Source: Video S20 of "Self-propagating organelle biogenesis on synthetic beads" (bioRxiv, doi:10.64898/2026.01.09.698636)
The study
The authors inject synthetic beads that capture a chosen centrosome assembly protein into early, syncytial Drosophila embryos, whose own centrosomes duplicate in rapid nuclear cycles, and test what the protein-coated beads do there.

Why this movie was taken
To follow a dye for centriole microtubules alongside three centriole proteins near the beads. Streptavidin beads (1 µm) carrying anti-ALFA nanobody were co-injected with Asl-ALFA mRNA, so that they capture Asl, and with CenSpark (magenta), a small fluorescent molecule that labels microtubule doublets/triplets. Three panels show different embryos; green is Sas-4 (left; frame label Sas-4-SG, legend Sas-4-NG), SG-Asl (middle) or Plk4-NG (right). SG is StayGold, NG NeonGreen. The embryos' own centrioles can also carry these labels; no arrows mark individual dots. Live super-resolution spinning-disk imaging, started about 30-45 min after injection. Clock in min:s, 00:00 to 20:30, about 30 s per frame. Scale bars 2 µm.

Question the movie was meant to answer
Where and when do CenSpark and each green marker appear at and around the beads, and how do their timings compare?

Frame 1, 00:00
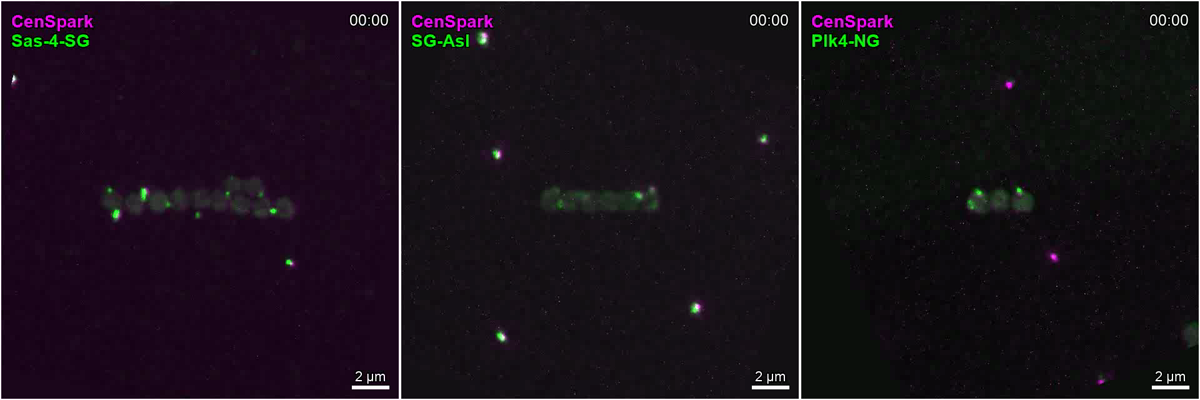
In these syncytial embryos, nuclei and centrosomes multiply in a shared cytoplasm, and each centriole normally templates one daughter per cycle. From other work, Asl on the mother's wall recruits the kinase Plk4, which, acting through Ana2, triggers assembly of a Sas-6 cartwheel. Sas-4 links the cartwheel to the microtubule wall, and the daughter later acquires Asl to become a mother itself (PMC4046630). The beads offer Asl on a surface with no centriole beneath, testing whether Asl can start this pathway and whether it yields doublet microtubules, which CenSpark reports.

Recruitment is already under way in this first frame, so its onset was missed. Sas-4 and Plk4 are concentrated in discrete foci on a few bead surfaces rather than coating them evenly, and SG-Asl forms a few foci above a faint bead haze. Most bead foci lack clear CenSpark, but two Sas-4 foci near one end of their chain already carry it, and two Asl foci at one end carry it weakly. Away from the beads, dots carrying both Asl and CenSpark, slightly offset, are probably the embryo's own centrioles. In the Plk4 embryo the free dots carry CenSpark with little Plk4, while the bead foci show the reverse: Plk4 accumulation does not by itself mean a microtubule wall.

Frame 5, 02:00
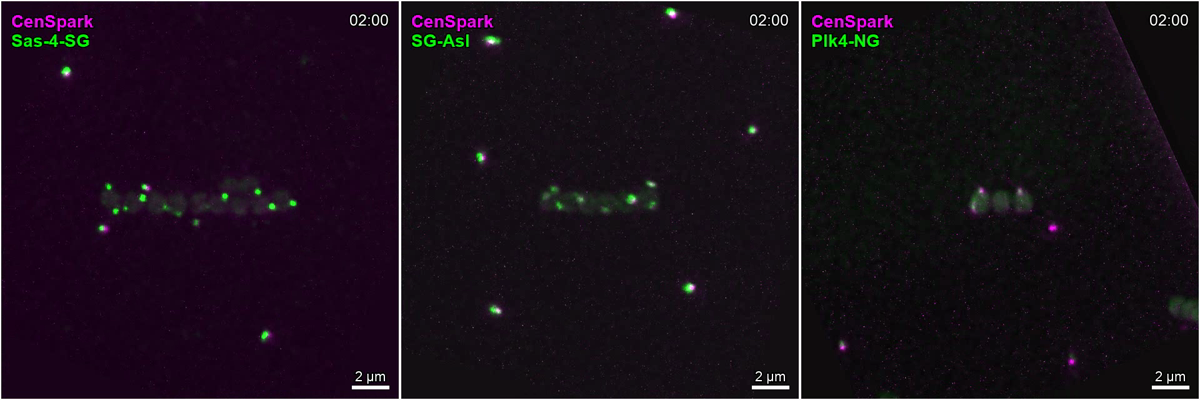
The bead-associated sites appear to be maturing: compact foci are becoming brighter and more numerous, and some now acquire CenSpark, consistent with microtubule walls forming at sites that already hold Sas-4, Asl or Plk4. On the Plk4 beads, the foci are still Plk4-rich at 01:00, look mixed by 01:30 and are CenSpark-positive with much less Plk4 by 02:00. The contrast with free centrioles was therefore transient. In other work, Plk4 at fly centrioles rises and falls each cycle (PMC7327525), and these sites probably follow a similar rhythm.

At the two CenSpark-positive places near one end of the Sas-4 chain, a single or elongated focus resolves into two: a CenSpark-positive one farther out, and a CenSpark-poor Sas-4 focus on the bead. This could be a new centriole separating while another assembly remains behind, though a chance association with an embryonic centriole is not excluded. SG-Asl foci also strengthen along their chain, and CenSpark rises beside several of them; it roughly doubles between 01:00 and 02:00 at the end focus that now sits farther out. Many Sas-4 foci still lack CenSpark, suggesting Sas-4 arrives first.

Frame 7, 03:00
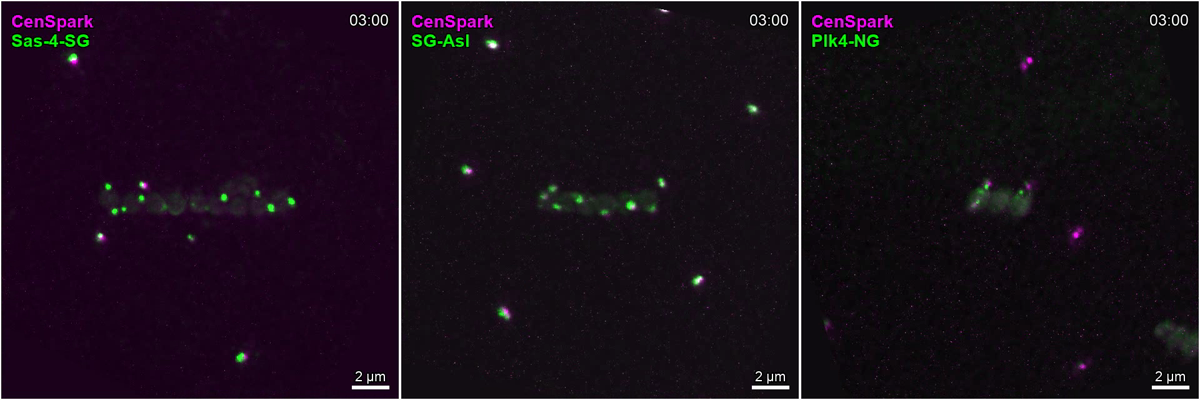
The Plk4 beads now appear to begin another round of recruitment while the CenSpark-positive structures formed there move outward. By 02:30 Plk4 has sharpened again beside CenSpark, most clearly on one end bead, and by 03:00 that site has resolved into a compact Plk4 focus at the bead and a CenSpark spot roughly half a micrometre farther out. A similar, closer pair sits at the other end. This supports the idea that Plk4 rises and falls, and suggests that the Asl surface, rather than the new microtubule structure, is the main site of renewed recruitment. Plk4 remains weak on the free centrioles nearby, but two of them look double in CenSpark at 03:00, perhaps mothers and daughters separating. Release from the beads and separation of free centrioles may therefore share a cue, with the beads reloading Plk4 first.

On the Sas-4 chain, a small focus that sat just off the bead edge moves farther away with at most faint CenSpark, so an assembly may drift free with little detectable wall. Most other Sas-4 foci stay in place without clear CenSpark. The outer Asl focus moves slightly farther away and now carries clear CenSpark.

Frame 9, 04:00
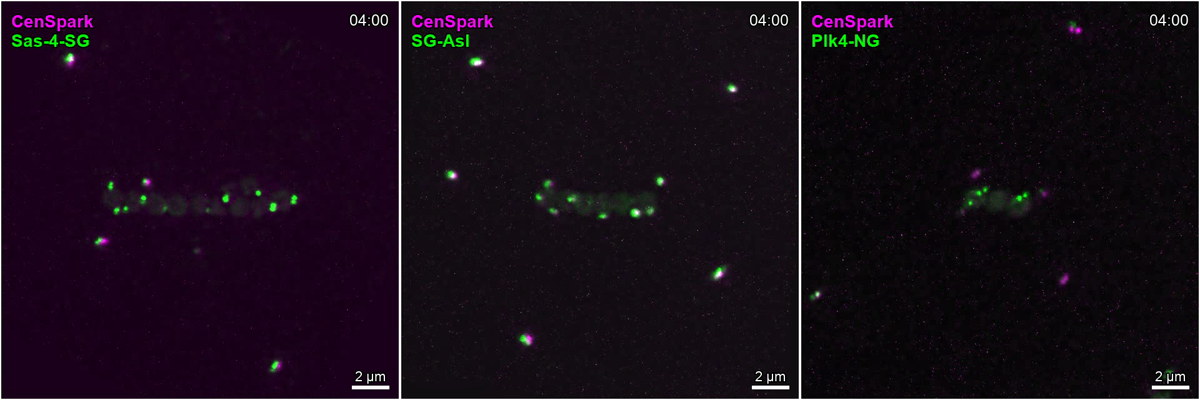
The Asl beads are now in a clear second wave of Plk4 recruitment, and the CenSpark-positive structures keep leaving. By 04:00 Plk4 has sharpened into about five bright, compact, CenSpark-poor foci, some paired on one bead, while the two CenSpark spots sit roughly 1 µm from the nearest foci. This strengthens the case for the bead surface as the renewing platform. Paired foci suggest that one bead can host several assembly sites, probably as Plk4 concentrates into local patches. A free centriole at the field edge also carries Plk4 from 03:30, so the embryo's own centrioles may be entering a similar phase.

On the Sas-4 chain, most foci stay in place without clear CenSpark. Several look elongated at 04:00, but they stretch along the same axis, so motion during the exposure explains this better than a second assembly at each site. The detached CenSpark-poor focus dims, probably by leaving focus as it drifts. On the Asl chain, wall signal is spreading: the brightest focus strengthens in CenSpark and most of the others now carry it weakly.

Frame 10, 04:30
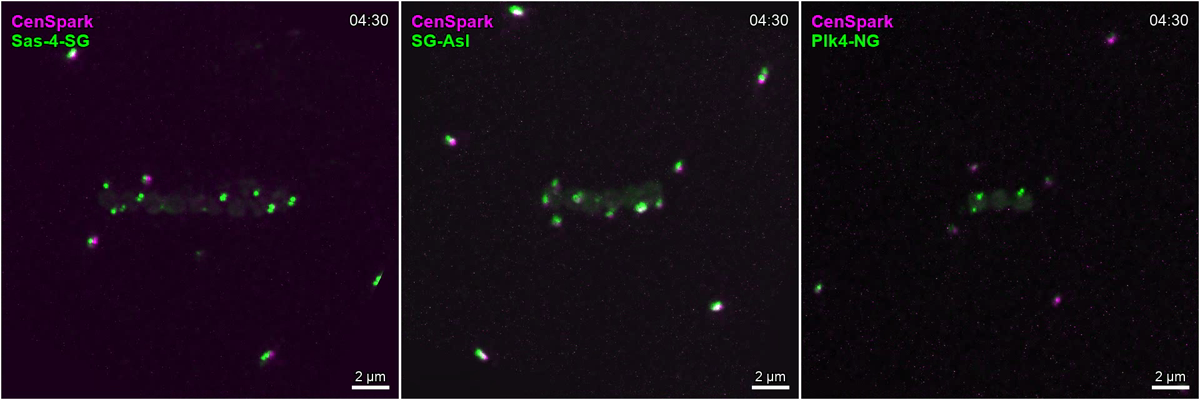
New centrosome-like structures are still leaving the Asl beads, while most assembly sites remain bound. On the Plk4 beads, the two CenSpark spots move from about 1 to 1.5 µm from the nearest Plk4 foci. A third, dim one, only a faint spot at the bead edge at 04:00, now sits clear of the chain. Plk4 stays compact on the beads but has not strengthened further, and some paired foci are harder to resolve, so this wave may be near its peak.

Several bead-bound Sas-4 foci look paired, but they and a free centriole are stretched along the same axis, which points to motion rather than duplication in place. One Sas-4 focus near the far end of the chain is gaining weak CenSpark, the first sign of a wall at a site that held Sas-4 alone.

On the Asl chain, the outer focus moves about 1.2 µm farther out and a second, at the opposite end, shifts outward by about half a micrometre. Weak CenSpark accompanies most Asl foci. Its similar offset at many of them could be channel shift, so I would not infer polarity.

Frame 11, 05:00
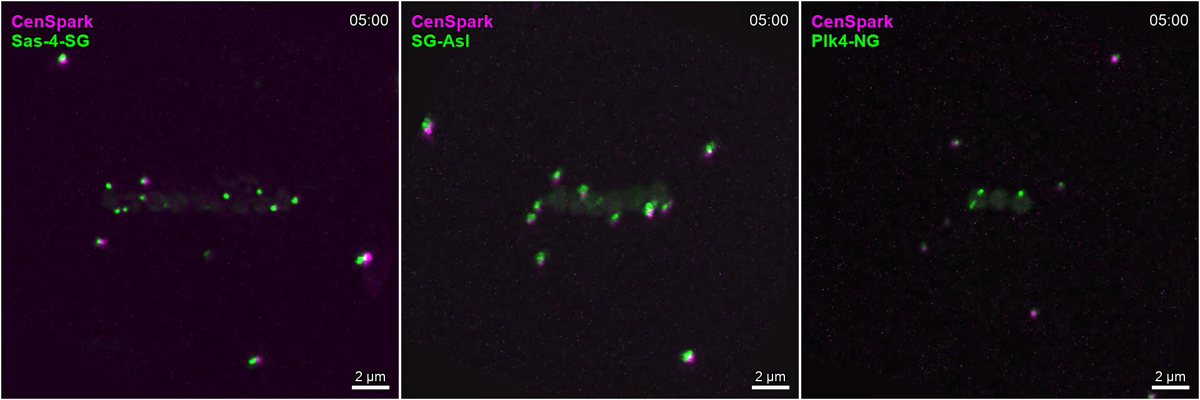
The structures released from the Asl beads are now separating faster. On the Plk4 beads, one of the earlier CenSpark spots moves from about 1.5 to 2.8 µm from the nearest bound Plk4 and the other reaches about 2 µm. Off one end, two structures now lie about 1.6 and 3.4 µm out where one was seen, so a fourth has probably left. Plk4 stays compact on the beads. On the Asl chain, the outer focus moves almost 2 µm farther, while at the opposite end four foci stand where three were, one apparently released about 2 µm clear. Free centrioles shift by similar distances, so cytoplasmic flow may contribute, but departure in several directions suggests forces on individual structures, probably from the microtubules they organise.

At least one released CenSpark spot now carries clear Plk4, indicating its own recruitment capacity. CenSpark is clearer beside most Asl foci, although its shared offset remains likely channel shift or motion between exposures.

Bead-bound Sas-4 foci look single. Most remain CenSpark-poor, still fitting Sas-4 preceding a detectable wall.

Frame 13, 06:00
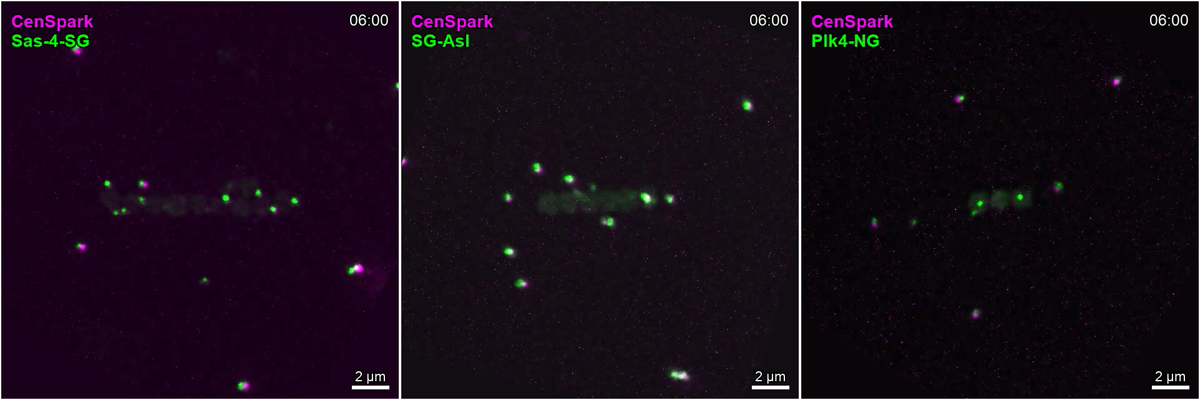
The Asl beads are now losing much of their attached population, and the departing structures behave more like independent centrioles. On the Asl chain, two foci at one end leave by about 1.5-2 µm between 05:00 and 06:00, and those above that end shift outward too. Most foci now overlap CenSpark, with the offset pointing different ways, so a fixed channel shift no longer explains it. The focus beside the chain's middle becomes elongated, with CenSpark mainly at one end, possibly a centriole with a partner or one seen in a new orientation.

On the Plk4 beads, two released structures move nearly 3 µm, mostly before 05:30. Such bursts suit intermittent microtubule pulling, although cytoplasmic flow could add. Plk4 is now clearer on several released structures, supporting their own recruitment capacity, while the bead foci stay CenSpark-poor.

Sas-4 bead foci barely move. Most still lack clear CenSpark, but the one near the far end of the chain now has it, so a wall appears beside Sas-4 that had been loaded for at least six minutes. Two outlying structures drift farther away. These separate embryos need not be at the same cycle stage.

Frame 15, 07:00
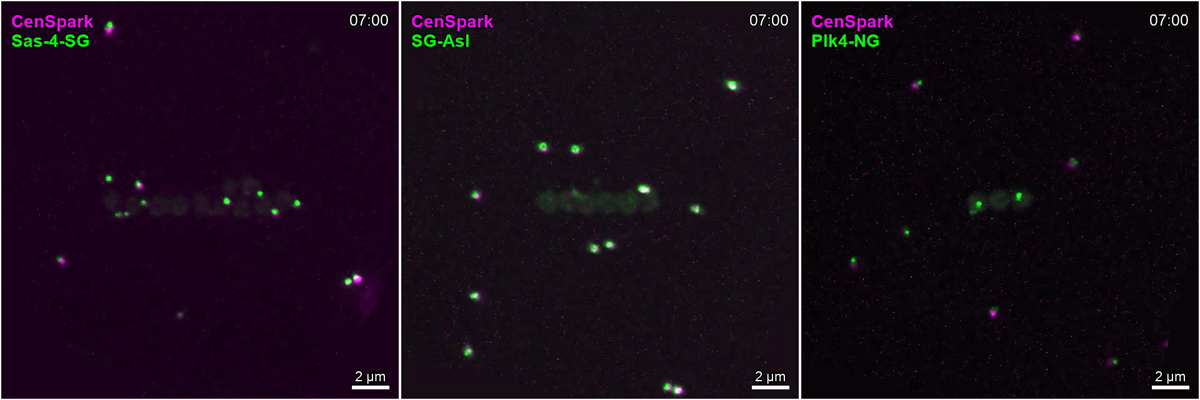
The Asl beads are now nearly emptied of Asl-rich foci, and the structures they released look increasingly like real centrioles. Several now show Asl as a small ring with CenSpark inside or to one side, as expected if Asl surrounds a microtubule wall seen roughly end-on. The elongated focus beside the chain splits by 06:30 into two, both carrying Asl and CenSpark and about 0.9 µm apart. This favours separation of a pair over reorientation, although the gap does not widen by 07:00. One bright focus remains on the chain.

In the Plk4 embryo, Plk4 now sits as a compact spot to one side of several released structures, which suggests each is marking a site for a new daughter; their Plk4 is at its highest so far. The bead-bound Plk4 persists without clear CenSpark.

Sas-4 bead foci hardly move, but three of them, toward the far end of the chain, now carry CenSpark, so walls are starting to form where Sas-4 came first. The free pair near the field edge becomes better resolved, its Sas-4-rich partner still CenSpark-poor.

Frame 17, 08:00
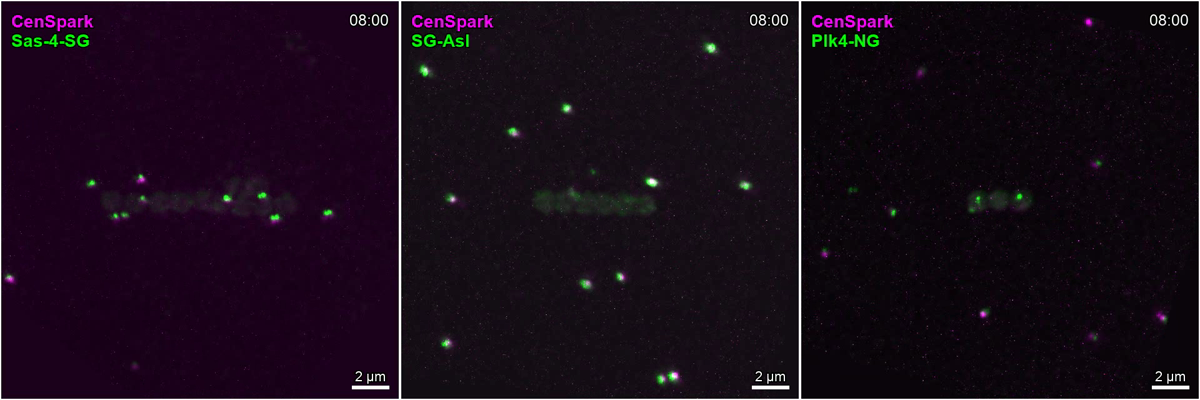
The centriole-like structures released from the Asl beads are now disengaging into independent units. The pair that split beside the Asl chain widens from about 0.9 to 1.9 µm, so it was two bodies separating, not one reorienting. A free pair at the field edge stays about 0.6 µm apart, which suggests that separation is regulated individually rather than driven by flow alone. The last bright Asl focus, strongly CenSpark-positive, edges off its bead. The beads keep their Asl haze, so they could still recruit.

Sas-4 sites are starting to follow. The focus at one chain end, which gained CenSpark before leaving, moves almost 2 µm away, and one at the opposite end, with weaker CenSpark, also slips off its bead. CenSpark is now visible beside about half of the remaining foci. This order, Sas-4, then wall, then departure, fits release of a maturing centriole. Several foci look stretched at 08:00, but along one shared axis, so motion rather than partners explains it.

Plk4 persists on the beads as small foci of fluctuating strength, still without clear CenSpark. It dims on some released structures, perhaps a falling phase or loss of focus.

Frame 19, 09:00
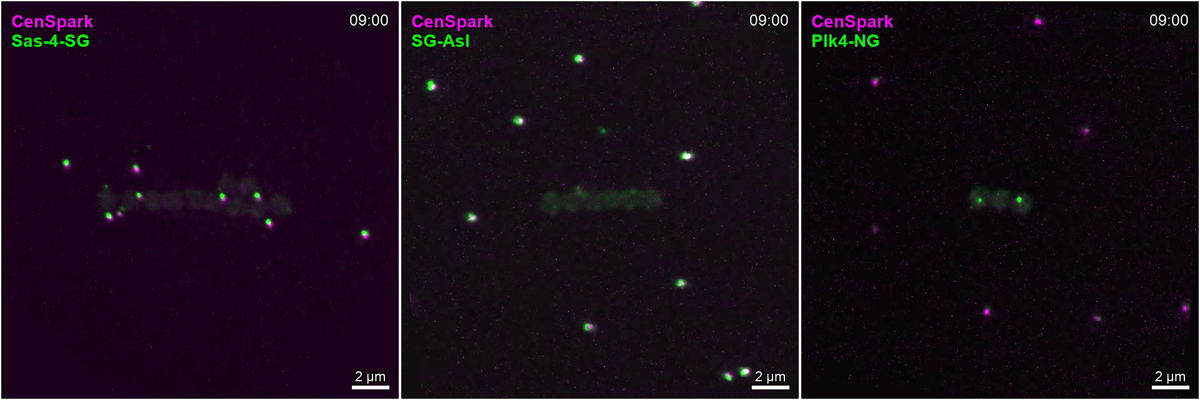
The microtubule walls are now catching up with Sas-4 at nearly every site, while Plk4 falls on the released structures. In the Sas-4 embryo, the gain that began at a few foci spreads, so that by 09:00 nearly all the older bead-associated foci carry adjacent CenSpark. The offset is largely shared, so it gives no polarity, but the gain itself fits doublets forming after Sas-4 arrives, here with a lag of several minutes.

Free structures in the Plk4 embryo become mostly CenSpark-only. Because several lose Plk4 while CenSpark remains, a falling phase fits better than loss of focus. Two compact, CenSpark-poor Plk4 foci persist on the end beads, perhaps because dense Asl retains the kinase longer.

The last bright Asl focus moves about 2.5 µm from its chain, leaving haze and a weak patch. The separated pair widens from 1.9 to about 5.5 µm, now behaving as independent bodies.

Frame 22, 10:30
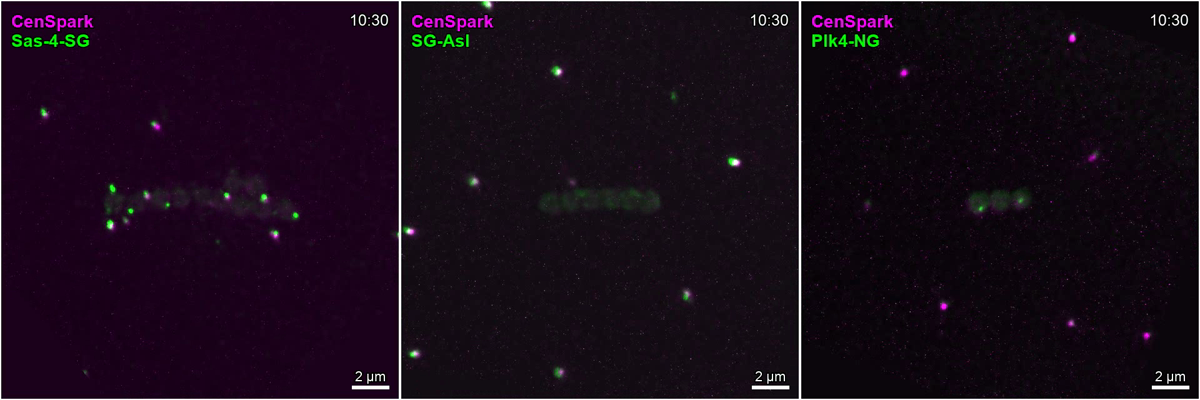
The Asl beads now appear to be building a second generation. In the Sas-4 embryo, new compact foci form at bead sites that were faint or empty at 09:00: one brightens at one end of the chain, another appears on the far-end bead by 09:30, and smaller ones follow nearby. They lack clear CenSpark, whereas older foci keep theirs, which supports Sas-4 arriving before a detectable wall.

On the Asl chain, the weak patch left at 09:00 gains CenSpark by 09:30. By 10:30 a dim, CenSpark-dominated spot sits roughly 0.6 µm from a remaining Asl patch on the bead. This is probably a young centriole leaving before it has loaded much Asl, since fly daughters acquire Asl late, though a passing centriole is possible.

Bead-bound Plk4 flickers but ends weaker than at 09:00, so its persistence looks more like a delayed decline than stable retention. Released structures stay CenSpark-dominated. Because these are separate embryos, falling Plk4 cannot be timed against rising Sas-4.

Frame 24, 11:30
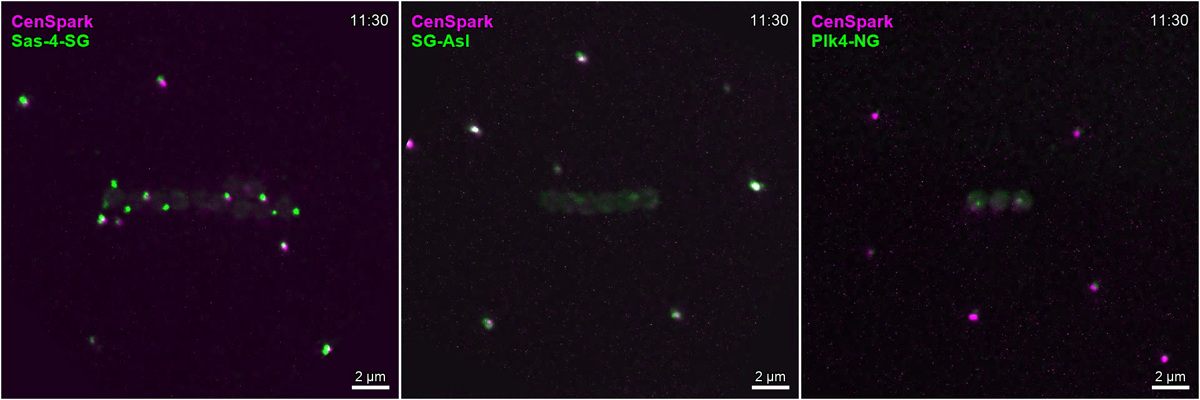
Walls now appear to be forming on the Asl beads as their Plk4 drops. In the Plk4 embryo, bead-bound Plk4 flickers at 11:00 and is faint by 11:30, confirming the delayed decline, while CenSpark, absent from these foci since about 04:00, returns weakly beside both end-bead sites. This is the order seen at the start: Plk4 first, CenSpark as it falls. Released structures remain CenSpark-dominated, so the wall signal outlasts the Plk4 that preceded it.

In the Sas-4 embryo, the recently formed foci hold their places and one mid-chain focus strengthens. Another small focus appears by 11:00 beside the far-end one and persists, so new sites are still being added. None shows clear CenSpark, which extends the lag between Sas-4 loading and a detectable wall to at least one to two minutes. Older mixed structures near both ends edge outward.

On the Asl chain, the dim CenSpark-dominated spot moves farther off the bead and by 11:30 shows Asl as well. This fits a young centriole that acquires Asl after its wall, as fly daughters do (PMC4046630), but CenSpark also weakens, so a change of focus or orientation could contribute.

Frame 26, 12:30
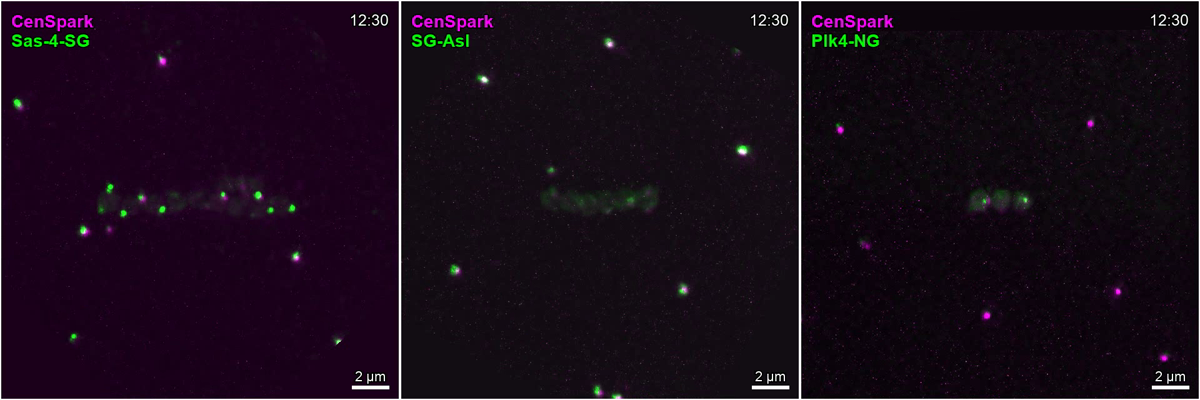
Plk4 appears to be starting another round of recruitment on Asl beads whose previous sites are already gaining walls. CenSpark strengthens beside the end-bead foci by 12:00, while Plk4 is still low, so this wall signal probably belongs to the preceding Plk4 round. Plk4 then sharpens on one end bead and forms compact foci on both end beads by 12:30. Earlier flicker makes this provisional, but a Plk4 spot also appears beside at least one released structure, so a shared cytoplasmic rhythm may be involved.

In the Sas-4 embryo, the youngest far-end focus strengthens but still lacks clear CenSpark, stretching its lag to about 1.5 minutes. Older mixed structures near both ends move roughly another micrometre outward, so those with walls leave while CenSpark-poor foci stay put.

The young structure beside the Asl chain stops moving outward and looks mostly Asl-positive by 12:30, consistent with later Asl loading, though its CenSpark is too weak to judge. A small Asl patch on a bead sharpens, possibly as a new site.

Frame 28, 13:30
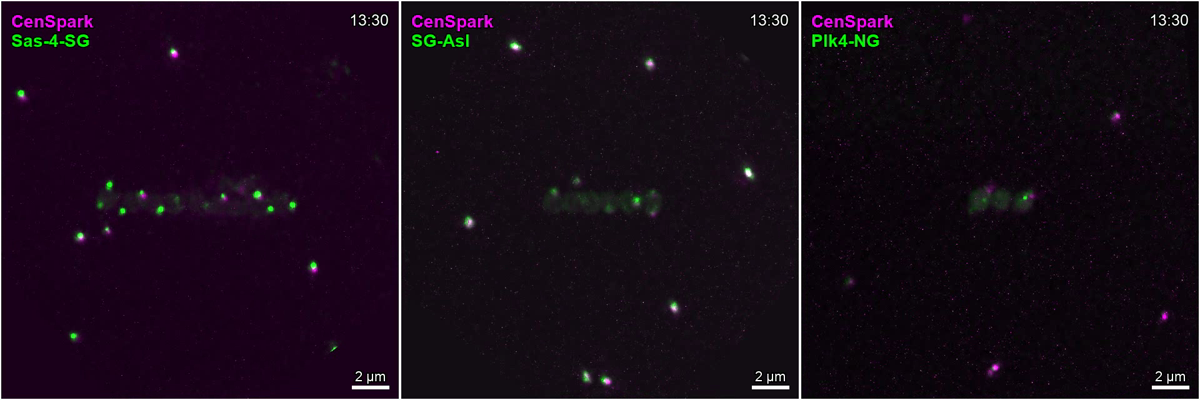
The Asl beads in the Plk4 embryo are pairing renewed Plk4 recruitment with wall-associated signal. The Plk4 focus on one end bead stays compact and has CenSpark on its outward side by 13:30. On the opposite end bead, a mixed focus becomes CenSpark-dominated at 13:00, then a diffuse CenSpark spot sits at the bead edge while weak Plk4 remains inside. This repeats the early sequence and strengthens the case for a second round there. Plk4 also reappears on a few released structures. Two of these look double in CenSpark at 13:00, and one still does at 13:30, possibly a mother with a walled daughter, although motion could contribute.

On the Asl chain, the small patch grows steadily into a bright focus, now a convincing new site. CenSpark appears at the end bead, and the young structure drifts along and back toward the chain, so its departure was not one-way.

Sas-4 bead foci persist, the youngest still without clear CenSpark, extending its lag to about 2.5 minutes.

